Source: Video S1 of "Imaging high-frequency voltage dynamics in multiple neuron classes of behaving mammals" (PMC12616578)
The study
The authors build fiber-optic and wide-field instruments (TEMPO) that use fluorescent voltage indicators to record the pooled membrane voltage of chosen neuron types in living mice.

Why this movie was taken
It appears to belong to the wide-field recordings of neocortex through a 7–8 mm glass cranial window in mice under ketamine-xylazine anesthesia. Virus delivers the green voltage indicator ASAP3 to one Cre-defined cell class, either parvalbumin interneurons or layer 2/3 pyramidal cells (which one is not certain here), and the reference fluor mRuby2 non-selectively, used to remove blood-flow and motion artifacts. Single panel; color is ΔF/F from -2 to 2%. By the printed color bar, red to yellow is toward hyperpolarization and blue toward depolarization. A is anterior (up), P posterior (down). Scale bar 1 mm. The printed clock runs from 0.00 to 10.14 s, about 0.04 s per frame if evenly spaced.

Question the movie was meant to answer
How does the voltage signal of the labeled neurons vary over space and time across the cortex under anesthesia?

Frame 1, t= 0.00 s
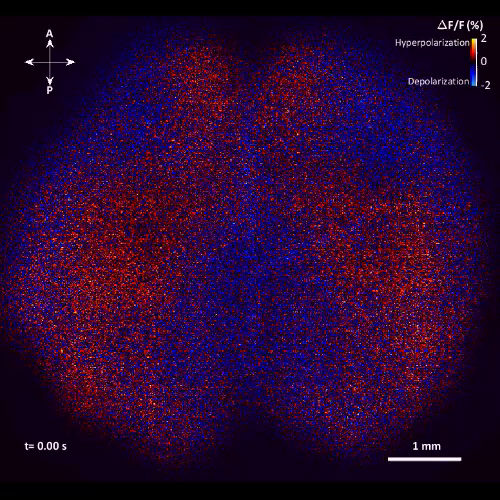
The dorsal neocortex of both hemispheres is seen here through its pooled membrane voltage, carried by one Cre-defined class: parvalbumin interneurons, which inhibit their neighbors, or layer 2/3 pyramidal cells, which excite locally and across the callosum. ASAP3 sits in their membranes and dims as they depolarize, so each pixel averages many somata and neurites, mostly subthreshold potential rather than single spikes. In other work, ketamine-xylazine puts cortex into a slow rhythm of about 1 Hz: recurrent excitation and thalamic input lift neurons into depolarized Up states, then they fall back into quiet, hyperpolarized Down states, often as traveling waves with faster oscillations superimposed. The movie asks how such changes are arranged across areas and time.

At this moment the cortex is not in one uniform state. The labeled neurons lean depolarized along the posterior midline, probably retrosplenial and adjoining medial cortex, and in anterolateral cortex, while they lean hyperpolarized in medial frontal and broad lateral territories, probably including somatosensory cortex. The rough mirror symmetry suggests hemispheres coupled by callosal or shared subcortical drive, although residual blood-flow signal could contribute near the midline sinus. Deviations are modest beneath pixel noise, and one frame cannot show whether a wave is traveling.

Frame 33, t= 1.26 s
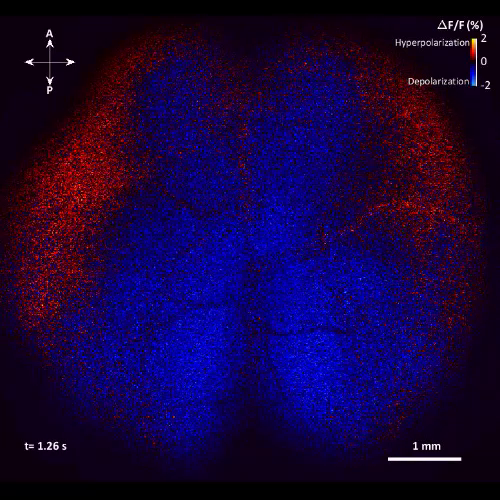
The labeled neurons swing repeatedly between depolarized and hyperpolarized states, with lateral and medial cortex often out of phase. Anterolateral cortex is strongly depolarized by 0.12 s. A shared Down-like state then begins in posteromedial cortex, probably retrosplenial, at 0.33 s and covers almost the whole dorsal cortex by 0.45 s, deepest in paired bands flanking the midline. Anterolateral cortex escapes first, from 0.51 s. Lateral cortex is hyperpolarized again at 0.84 and 1.26 s while posteromedial cortex is depolarized, and at 1.08 s the roles are reversed.

Lateral Down states return about every 0.4-0.45 s, a delta-range rhythm of roughly 2 Hz. In other ketamine-xylazine recordings, delta activity near 2 Hz mixes with the slower 1 Hz rhythm [PMC4315041]. Recurrent excitation probably builds each depolarization, and adaptation and inhibition end it. The lateral-medial opposition fits either a traveling wave or regions locked in antiphase. The hemispheres stay nearly matched, supporting callosal or common thalamic coupling. Reversals within about 0.2 s are too fast for slow blood-flow changes, although heartbeat residue could contribute, and the vessel-shaped lines are probably residual vascular signal.

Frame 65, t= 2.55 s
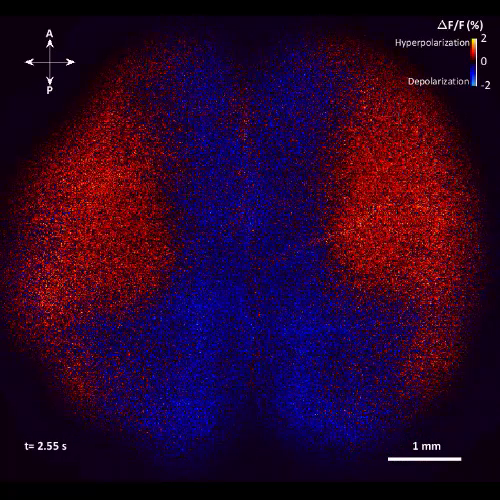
The cortex passes through one more lateral Down-like state, a long and nearly global Up-like state, and then a broad Down-like state that appears first in posteromedial cortex. The labeled neurons of lateral cortex hyperpolarize strongly at 1.35 s, then depolarize until only paired patches, probably parietal-somatosensory, remain at 1.44 s. From 1.50 to 1.74 s nearly everything is depolarized, apart from a weak frontolateral dip in one hemisphere when the next lateral beat was due.

Retrosplenial cortex hyperpolarizes by 1.80 s and posterior, probably visual, cortex by 1.92 s. The border with depolarized anterolateral cortex then stands still until 1.98 s, while both sides strengthen. Most of the front follows within about 0.1 s, so by 2.10 s nearly everything is silenced, most strongly posteriorly. This looks like steps held at an areal border rather than one steady wave. Staggered thalamic withdrawal, or loss of recurrent excitation through adaptation, could produce it in either candidate cell class.

Depolarization returns broadly by 2.31 s, then lateral cortex alone hyperpolarizes by 2.55 s in both hemispheres. Lateral Down states at 1.35, 2.10 and 2.55 s roughly fit the 2 Hz beat with one weak or missing turn, while broad Down states lie about 1.65 s apart. Lateral cortex thus keeps a faster rhythm than medial cortex.

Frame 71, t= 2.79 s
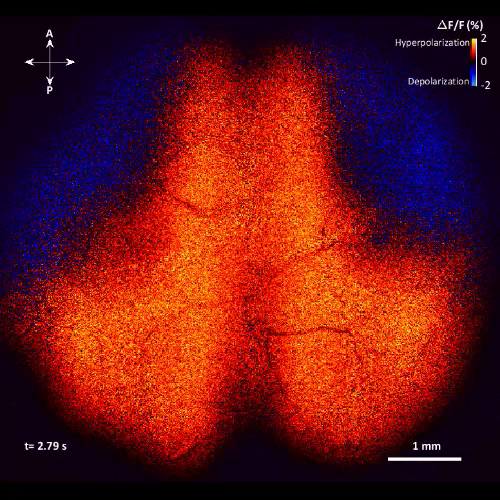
The cortex reverses its lateral-medial pattern in about a quarter of a second, as medial and posterior cortex follow lateral cortex into hyperpolarization. The labeled neurons of medial parietal and probable retrosplenial cortex change over a wide area at once at 2.61 s, while medial frontal and posterior cortex on either side is still depolarized, so border spread alone does not explain it. By 2.67 s hyperpolarization is almost everywhere except the frontal midline and paired posterior patches, probably visual cortex, which hold out longest. Between 2.73 and 2.79 s it deepens sharply along the medial bands and across posterior cortex, suggesting a coordinated loss of recurrent and thalamic excitation.

Meanwhile anterolateral cortex is already recovering. A small focus, probably somatosensory, depolarizes in one hemisphere at 2.70 s, while its counterpart only weakens. The frontolateral margin on the same side flips separately at 2.73 s, and both anterolateral cortices are depolarized by 2.79 s. Lateral circuits probably start the next Up state while medial circuits are still silenced, so the antiphase may reflect a lag along a traveling cycle. Retrosplenial cortex entered its Down state about 0.1 s after frontolateral cortex. This deep, though not global, state comes only 0.69 s after the last, so the earlier 1.65 s spacing is not a fixed period.

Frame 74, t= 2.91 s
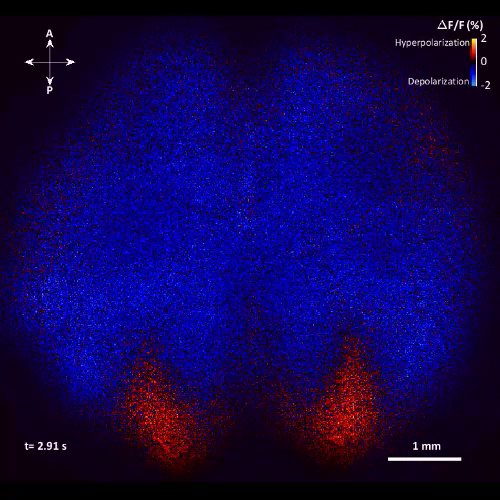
The cortex enters a new Up-like state as depolarization sweeps out of both anterolateral territories, supporting the earlier idea that lateral circuits lead the cycle. By 2.85 s the fronts have moved medially and posteriorly in both hemispheres, roughly 1.3-1.7 mm along the lateral margins in 0.06 s, or about 20-28 mm/s. The labeled neurons near the midline between frontal and posterior cortex have also lost most of their hyperpolarization, splitting the remaining Down territory in two.

The medial frontal remnant then flips within 0.06 s, faster than steady creep of its border would predict, so long-range corticocortical or thalamic drive probably supplements local recurrent spread. At 2.91 s only paired posterior patches, probably visual cortex, remain hyperpolarized, with depolarized tissue on their medial and lateral sides. Depolarization is about equally strong in posterolateral and medial parietal cortex and weaker in the frontolateral territories that led. One far lateral margin is already weakening while its counterpart holds, so this is less a narrow crest passing across cortex than areas switching on in turn and staying on.

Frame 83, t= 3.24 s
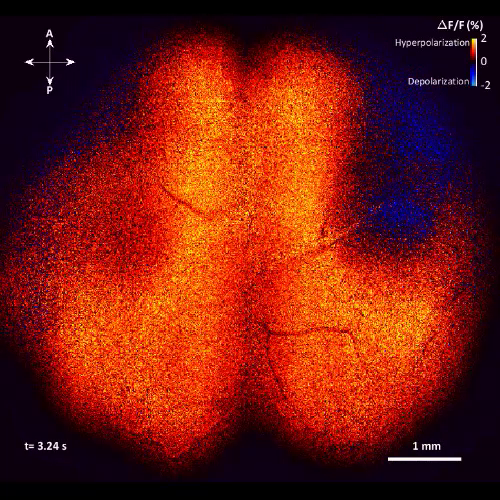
The cortex completes one Up-Down cycle: the last posterior patches depolarize by 2.94 s, and the Down-like state then begins where the Up-like state began. The labeled neurons of anterolateral cortex, probably somatosensory, weaken and turn hyperpolarized by 3.00 s, more clearly in one hemisphere. By 3.09 s both anterolateral territories are hyperpolarized with a sharp posterior border, perhaps an areal boundary close to where depolarization stood still at 1.92-1.98 s. Hyperpolarization then covers the remaining 2 mm or so of posterior cortex by 3.18 s, roughly 20-25 mm/s, after the tissue there has partly faded in place.

Lateral and posterior cortex each stay depolarized for about 0.2-0.3 s, so adaptation or inhibition probably ends each region's Up state locally, in order of onset. Unlike the 2.10 s Down state, this one does not start posteriorly.

By 3.24 s the medial bands and posterior cortex are deeply hyperpolarized, while a lateral focus depolarizes again in one hemisphere, its counterpart lagging. It lies within about 0.4 mm of the 2.70 s focus, on the same side and about 0.5 s later, so the lateral rhythm of roughly 2 Hz continues. Vessels change less than surrounding tissue, favoring a neuronal signal.

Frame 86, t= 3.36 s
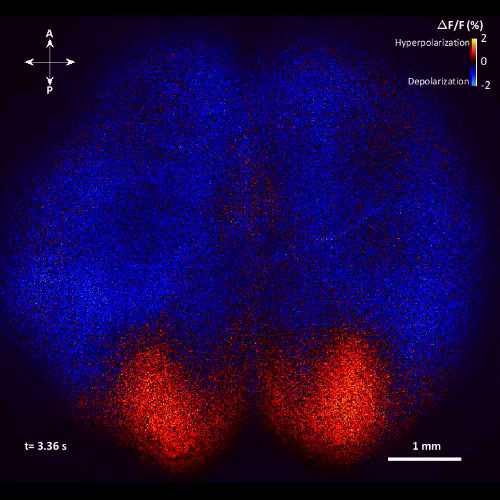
The cortex launches another Up-like state along nearly the same route as at 2.85-2.91 s, suggesting that stable wiring and local excitability shape the path. One hemisphere leads: its anterolateral cortex is broadly depolarized by 3.30 s, while the other keeps a hyperpolarized, probably parietal-somatosensory patch that flips by 3.33 s. This catch-up within about 0.06 s fits callosal recruitment, although slightly staggered thalamic input could also produce it.

Posterior cortex hyperpolarizes further at 3.30 s, so its Down state is still deepening as the Up state begins elsewhere. By 3.33 s, the Down territory narrows to a frontal midline wedge and a posterior domain joined by a weakening bridge. The wedge then fades almost as a whole by 3.36 s, again favoring long-range drive, while lateral borders of the posterior domain retreat about 0.7 mm, roughly 20-25 mm/s. Probable visual cortex is recruited last once more, 0.45 s after the matching pattern at 2.91 s, strengthening the local 2 Hz rhythm.

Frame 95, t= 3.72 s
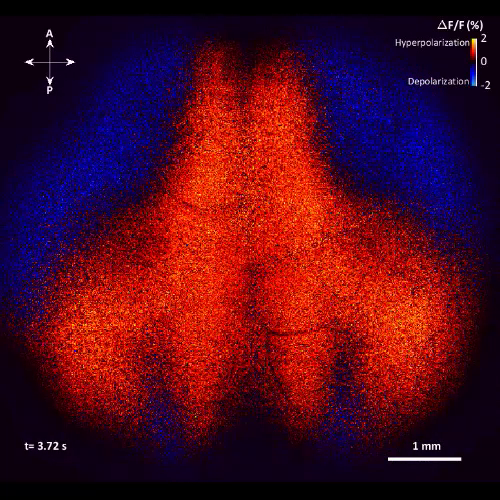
The cortex runs the next half-cycle over nearly the same map, with a Down-like state following the Up-like state from anterolateral to medial and posterior cortex. The last posterior patches depolarize by 3.42 s, just as the labeled neurons of the far lateral cortex return toward baseline. By 3.48 s both anterolateral margins are hyperpolarized, one hemisphere more strongly.

The hyperpolarization is deep by 3.57 s but barely advances by 3.60 s, halting at a posterior border like that at 3.09 s, which strengthens the areal-boundary idea. Medial cortex meanwhile fades toward baseline in place, then hyperpolarizes by 3.72 s. This looks less like one steady wave than regions losing excitation in sequence, probably through local adaptation and linked by long-range drive.

Anterolateral cortex depolarizes again from 3.66 s, first in one hemisphere, while narrow paired posterior strips, probably visual cortex, are still leaving their Up state. The pattern resembles 2.79 s two cycles on, about 0.46 s each, supporting the roughly 2 Hz rhythm.

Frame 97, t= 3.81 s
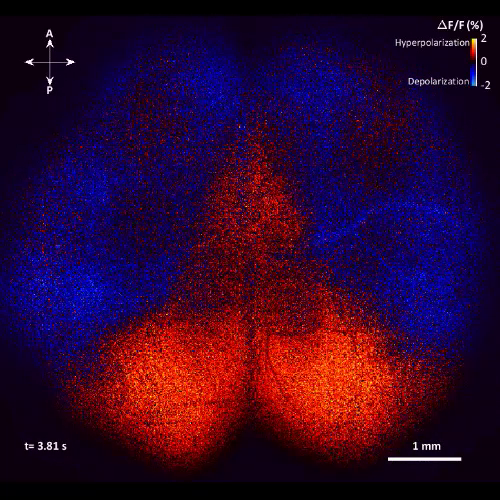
The cortex launches a third similar Up-like state from its lateral margins, about 0.45 s after the matching stage at 3.33-3.36 s, so the 2 Hz rhythm and its route both persist. The labeled neurons of probable visual cortex first fall into their Down state: the strips still depolarized at 3.72 s are deeply hyperpolarized by 3.78 s, even as depolarization advances in front of them. Recruitment and silencing thus run at once in different areas, probably because each region follows its own excitation and adaptation.

The posterior domain's lateral borders retreat at roughly 15 mm/s. One hemisphere lags in parietal cortex at 3.78 s and nearly catches up by 3.81 s. The frontal midline flips early, and the remaining medial wedge then fades largely in place, again suggesting long-range drive. Patches of anterolateral cortex already sit near baseline, so this Up state is brief or weak there. One vessel now appears more negative than nearby tissue, so vascular residue remains locally.

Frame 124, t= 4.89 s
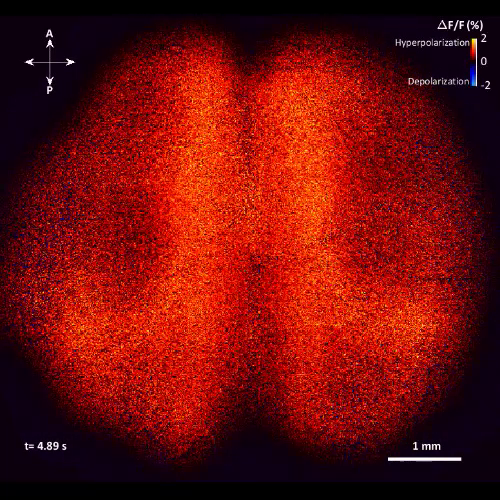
The cortex slips out of its lateral-medial alternation and ends this stretch swinging almost as one unit. The labeled neurons of frontolateral cortex keep their beat of roughly 2 Hz, entering Down-like states at about 3.85, 4.30 and 4.75 s. Posteromedial cortex runs slower: its Down state trailed the lateral one by about 0.13 s at 3.13 s, 0.22 s at 3.68 s and 0.28 s at 4.14 s. The two are therefore nearly opposite at 3.96 s, when lateral cortex is hyperpolarized and medial cortex depolarized, and at 4.20 s, when the roles are reversed. Medial and posterior cortex is strongly depolarized again at 4.41-4.47 s. By 4.53 s it only weakens, at a phase when earlier cycles put it in a deep Down state.

Missing that turn leaves medial and posterior circuits in step with lateral ones. Nearly the whole dorsal cortex is depolarized by 4.65-4.71 s. The Down state that follows still starts frontolaterally, but it reaches posterior cortex within about 0.1 s and is deep by 4.89 s, most strongly in the bands flanking the midline and in posterolateral patches. Regional rhythms with slightly different periods, loosely linked by thalamic or long-range drive, would slip past each other this way; a single change in common drive could also do it.

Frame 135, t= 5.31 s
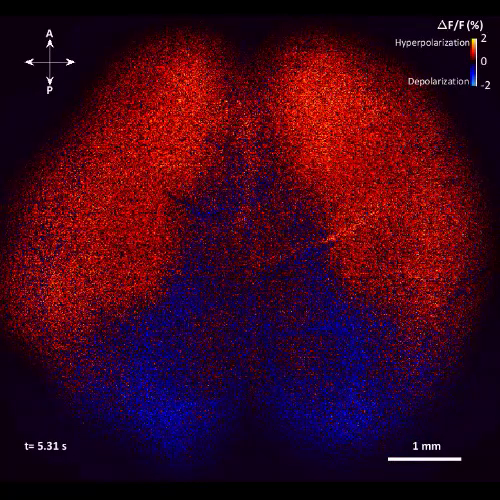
The cortex returns to slower sequential recruitment straight after its shared Down state, so near-synchrony lasted about one cycle. By 4.95 s the labeled neurons of frontolateral cortex begin to depolarize, one hemisphere first, while the medial bands stay deeply hyperpolarized. By 5.04 s anterior and lateral cortex have flipped in both hemispheres, including most of those frontal bands.

The posterior domain then shrinks at roughly 20-35 mm/s, leaving paired patches in probable visual cortex at 5.07 s. A shared Down state therefore does not force a shared restart; anterolateral circuits probably recover excitability first or receive earlier thalamic drive.

Almost all areas are depolarized at 5.16 s, but the lateral margins are already failing. By 5.31 s hyperpolarization covers frontal and lateral cortex, central medial cortex hovers near baseline, and posterior cortex remains weakly depolarized. Medial frontal cortex quiets with lateral cortex, an anterior-posterior opposition much like the one at 3.12 s. Retrosplenial cortex again trails the lateral Down state by only about 0.13 s, so the recent slip has reset the lag to its earlier value while the lateral rhythm of roughly 0.45 s continues.

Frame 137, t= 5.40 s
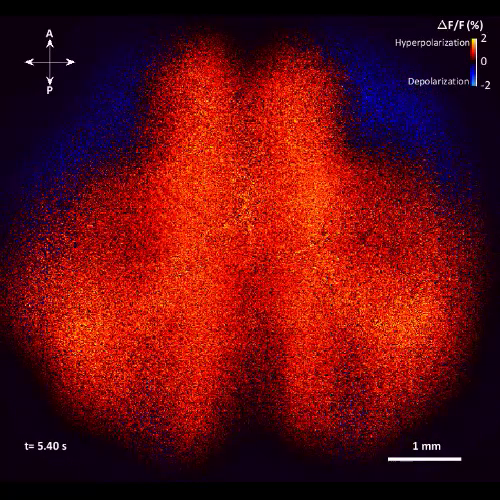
The cortex completes its Down-like state while the next Up-like state already starts at the anterolateral margins. By 5.34 s the labeled neurons of central medial cortex have left baseline and hyperpolarized over more than 1 mm within 0.03 s, too fast for the 20-30 mm/s spread estimated earlier. Paired posteromedial bands, probably retrosplenial and adjoining cortex, hyperpolarize too, leaving posterior strips in probable visual cortex weakly depolarized, with silenced tissue on both sides. These circuits probably lose a shared thalamic or long-range excitatory drive, while visual cortex again follows last.

By 5.40 s those strips have flipped, and hyperpolarization is deepest in the medial bands and paired posterolateral patches. It has weakened in lateral parietal-somatosensory cortex, next to the anterolateral territories that are now depolarized in both hemispheres, more strongly in one. This restart comes about 0.45 s after that at 4.95 s, so the roughly 2 Hz rhythm and anterolateral lead persist, and the anterior-posterior opposition at 5.31 s was a brief phase.

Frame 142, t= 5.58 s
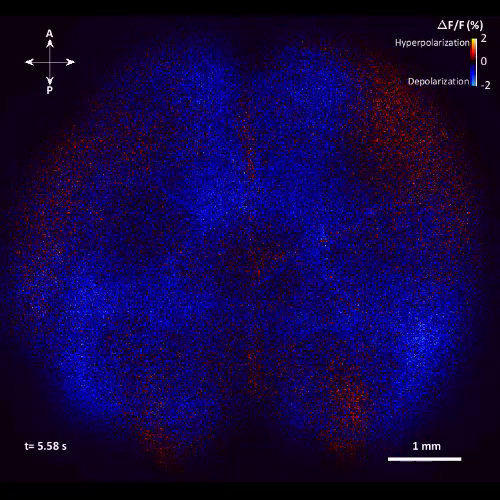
The cortex launches another Up-like state along the familiar anterolateral-to-posterior route, and its paired visual patches appear at 5.55 s, 0.48 s after their match at 5.07 s. Up to 5.46 s the labeled neurons depolarize in frontolateral cortex while far posterior cortex is still hyperpolarizing. By 5.52 s nearly all lateral and central cortex has flipped, with lateral fronts moving at roughly 20-25 mm/s.

A small midline wedge stays weakly hyperpolarized with depolarized, probably retrosplenial, tissue behind it. The Down territory therefore breaks apart rather than simply shrinking, again suggesting long-range or thalamic drive beyond local spread.

The Up state weakens across most areas by 5.55 s, before the visual patches are recruited, so adaptation or inhibition probably acts within about 0.1-0.2 s. By 5.58 s those patches have nearly faded, and the lateral margins are hyperpolarized again, more strongly in the hemisphere that depolarized more strongly at 5.40 s, as expected if each region's silencing follows its own excitation.

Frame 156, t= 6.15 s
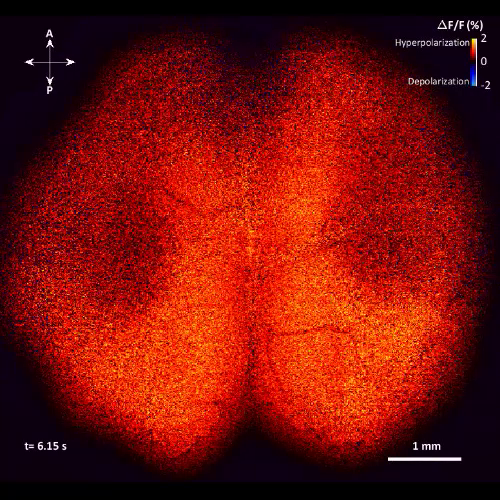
The cortex starts the usual lateral-to-posterior cycle, but the lateral Up-like state fails to capture posterior cortex and gives way to a deep, nearly global Down-like state. By 5.67 s the labeled neurons of both anterolateral territories are hyperpolarized, while medial and posterior cortex stays depolarized and strengthens to 5.76 s. The roles reverse by 5.88 s and are sharply divided by 5.94 s, roughly keeping the 2 Hz timing.

Posterior cortex then stays hyperpolarized and deepens instead of flipping, and the posterior border of the lateral Up state moves less than about 0.3 mm in 0.09 s. By 6.06 s the lateral margins hyperpolarize, leaving paired depolarized islands, probably parietal-somatosensory. Those islands are among the least hyperpolarized tissue at 6.15 s, as expected if they were silenced late. The same stand-off at much the same border preceded the global Down state of 2.07-2.10 s, so this failure is a recurring outcome.

Probably the strong 5.76 s depolarization left posterior circuits heavily adapted or inhibited, or thalamic drive weakened. Lateral activation alone therefore does not guarantee posterior recruitment. Vessels again change less than surrounding tissue, favoring a neuronal signal.

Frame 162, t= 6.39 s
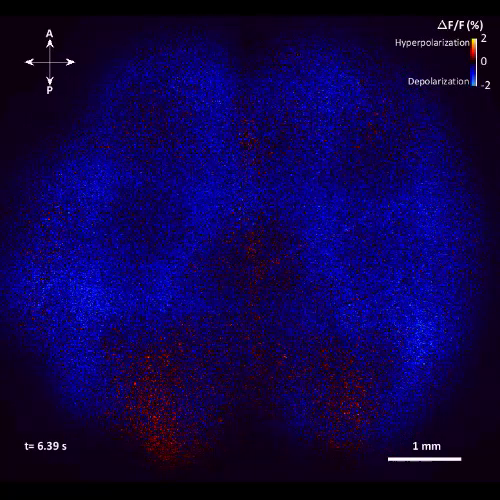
The cortex holds its deep Down-like state until about 6.21 s, with the labeled neurons of the frontal midline hyperpolarizing last, then launches an Up-like state that this time does capture posterior cortex. Depolarization starts in frontolateral cortex, first and more strongly in one hemisphere at 6.27 s. The parietal islands, although least hyperpolarized, do not lead, so restart probably depends on incoming drive or intrinsic excitability in frontolateral circuits.

By 6.33 s depolarization has run posteriorly along both lateral margins at roughly 25-35 mm/s. Medial posterior cortex, probably retrosplenial, approaches baseline ahead of those fronts, suggesting long-range or thalamic input. At 6.39 s only paired probable visual patches stay weakly hyperpolarized, the familiar last stage.

Lateral cortex returns about 0.4 s after its previous start, while posterior cortex stays hyperpolarized for nearly 0.5 s, longer than in recent cycles. Posterior circuits thus apparently skipped one beat, and this rest probably let adaptation or inhibition fade enough for recruitment.

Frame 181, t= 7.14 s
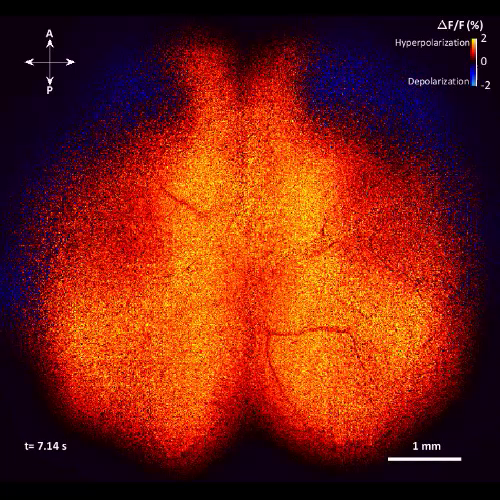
The cortex runs one more lateral-led half-cycle, slips into a shared Up-like state, then collapses into the deepest Down-like state so far. By 6.51 s the lateral margins are hyperpolarizing while medial and posterior neurons are strongly depolarized. By 6.63 s anterolateral cortex is broadly hyperpolarized, with the sharp posterior border seen before, which strengthens the areal-boundary idea.

Medial and posterior cortex only weakens toward baseline, and by 6.75 s almost everything is depolarized except small frontal-midline patches and a one-sided parietal patch. As at 4.53-4.71 s, a missed Down state brings medial cortex back into step with lateral cortex, so this looks like a repeatable mode.

The ending differs: from 6.87 s paired bands, probably retrosplenial, hyperpolarize first and most strongly, recalling the posteromedial onset at 1.80 s. Silence is widespread by 7.02 s, with probable visual islands lagging, then deepens together by 7.14 s, probably through shared loss of thalamic or long-range drive plus adaptation. Both frontolateral margins are already weakly depolarized, probably restarting the cycle.

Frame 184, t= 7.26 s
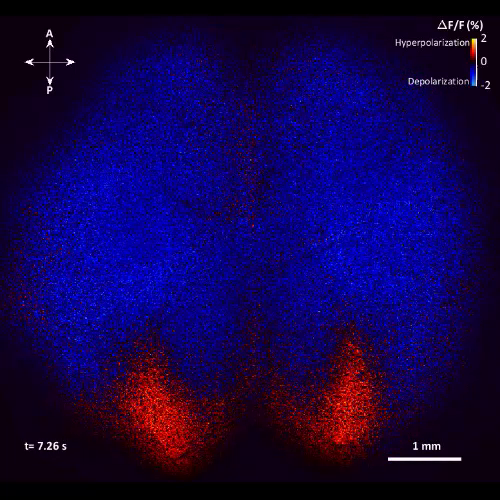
The cortex leaves its deep Down-like state through the familiar lateral-led Up-like state, confirming that the weak frontolateral depolarization at 7.14 s was a restart. The labeled neurons there spread depolarization along both lateral margins from 7.17 s, at roughly 35 mm/s, with the hemispheres unusually well matched.

By 7.20 s a midline territory about 1 mm across, probably medial parietal and retrosplenial cortex, has lost much of its hyperpolarization while silenced tissue still surrounds it. A contiguous front cannot have reached it, so this is among the clearest signs here of long-range or thalamic recruitment running alongside local spread.

By 7.26 s only paired, probably visual, patches remain hyperpolarized, while the lateral margins that led are still fully depolarized. This stage comes 0.87 s after its match at 6.39 s, about two cycles. The shared Up and Down states in between thus left the roughly 2 Hz timing nearly intact, and this deep Down state, unlike that around 5.94-6.15 s, ends in full capture of most posterior cortex.

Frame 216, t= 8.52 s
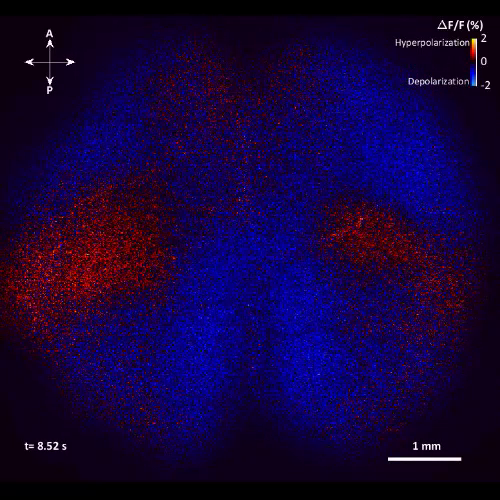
The cortex slips again from lateral-led alternation into a shared cycle, but posterior cortex now takes a much weaker part. By 7.44 s the labeled neurons of anterolateral cortex are deeply hyperpolarized in front of the familiar posterior border, while posteromedial cortex stays depolarized throughout and so misses this Down-like state. Depolarization is nearly global from 7.62 s, and a broad Down state follows by 7.89 s, deepest in the probable retrosplenial bands and sparing the frontal midline and much of probable visual cortex. As with the alignments ending at 4.89 and 7.14 s, a missed medial turn comes first.

The recovery takes a different route. At 8.07 s paired parietal-somatosensory islands and retrosplenial cortex lag, whereas probable visual cortex, usually last, is already depolarized, perhaps because it was silenced less.

Lateral cortex enters Down states at about 7.35, 7.8 and 8.3 s, and the last is again deep and broad by 8.40 s. At 8.52 s frontolateral cortex has already restarted, one hemisphere more strongly, and posteromedial cortex is depolarized, so parietal-lateral cortex is the last remnant of that Down state. Shared drive probably sets the lateral tempo, while local excitability decides which areas follow and which lag.

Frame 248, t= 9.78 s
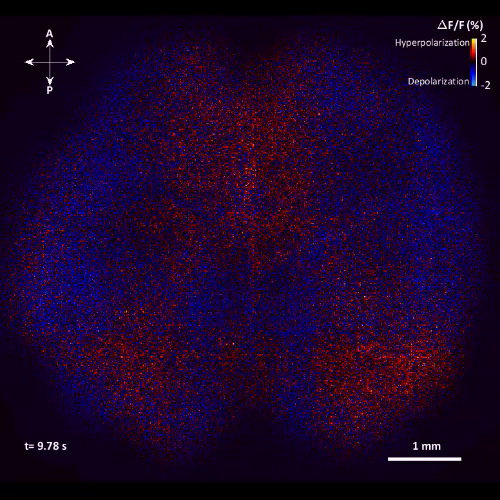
The cortex keeps its lateral beat for two more turns while posteromedial cortex drifts against it, then loses amplitude almost everywhere. Posteromedial neurons hyperpolarize in their own bands at 8.61-8.67 s while lateral cortex is depolarized. By 8.79 s both are hyperpolarized, and at 8.85-8.94 s anterolateral cortex is deeply hyperpolarized while posteromedial cortex has already turned depolarized. The parietal-somatosensory islands are again the last to recover, by 9.12 s.

After widespread depolarization at 9.18-9.24 s, the lateral margins and probable retrosplenial bands are hyperpolarized together at 9.36 s, while the islands stay depolarized or near baseline, as at 6.06 s. These circuits can thus repeatedly escape or lag a wider silencing. Lateral cortex is strongly depolarized again by 9.48 s, retrosplenial cortex hyperpolarizes alone at 9.51 s, and nearly everything is depolarized at 9.66-9.72 s.

Lateral Down states begin at about 8.75 and 9.25 s, close to the usual spacing. At 9.75-9.78 s, when the next is due, lateral depolarization weakens by about half but does not reverse, and only frontal-midline and posterolateral cortex lean hyperpolarized. The drive for that beat probably arrived, too weak or too poorly synchronized to silence the lateral circuits.

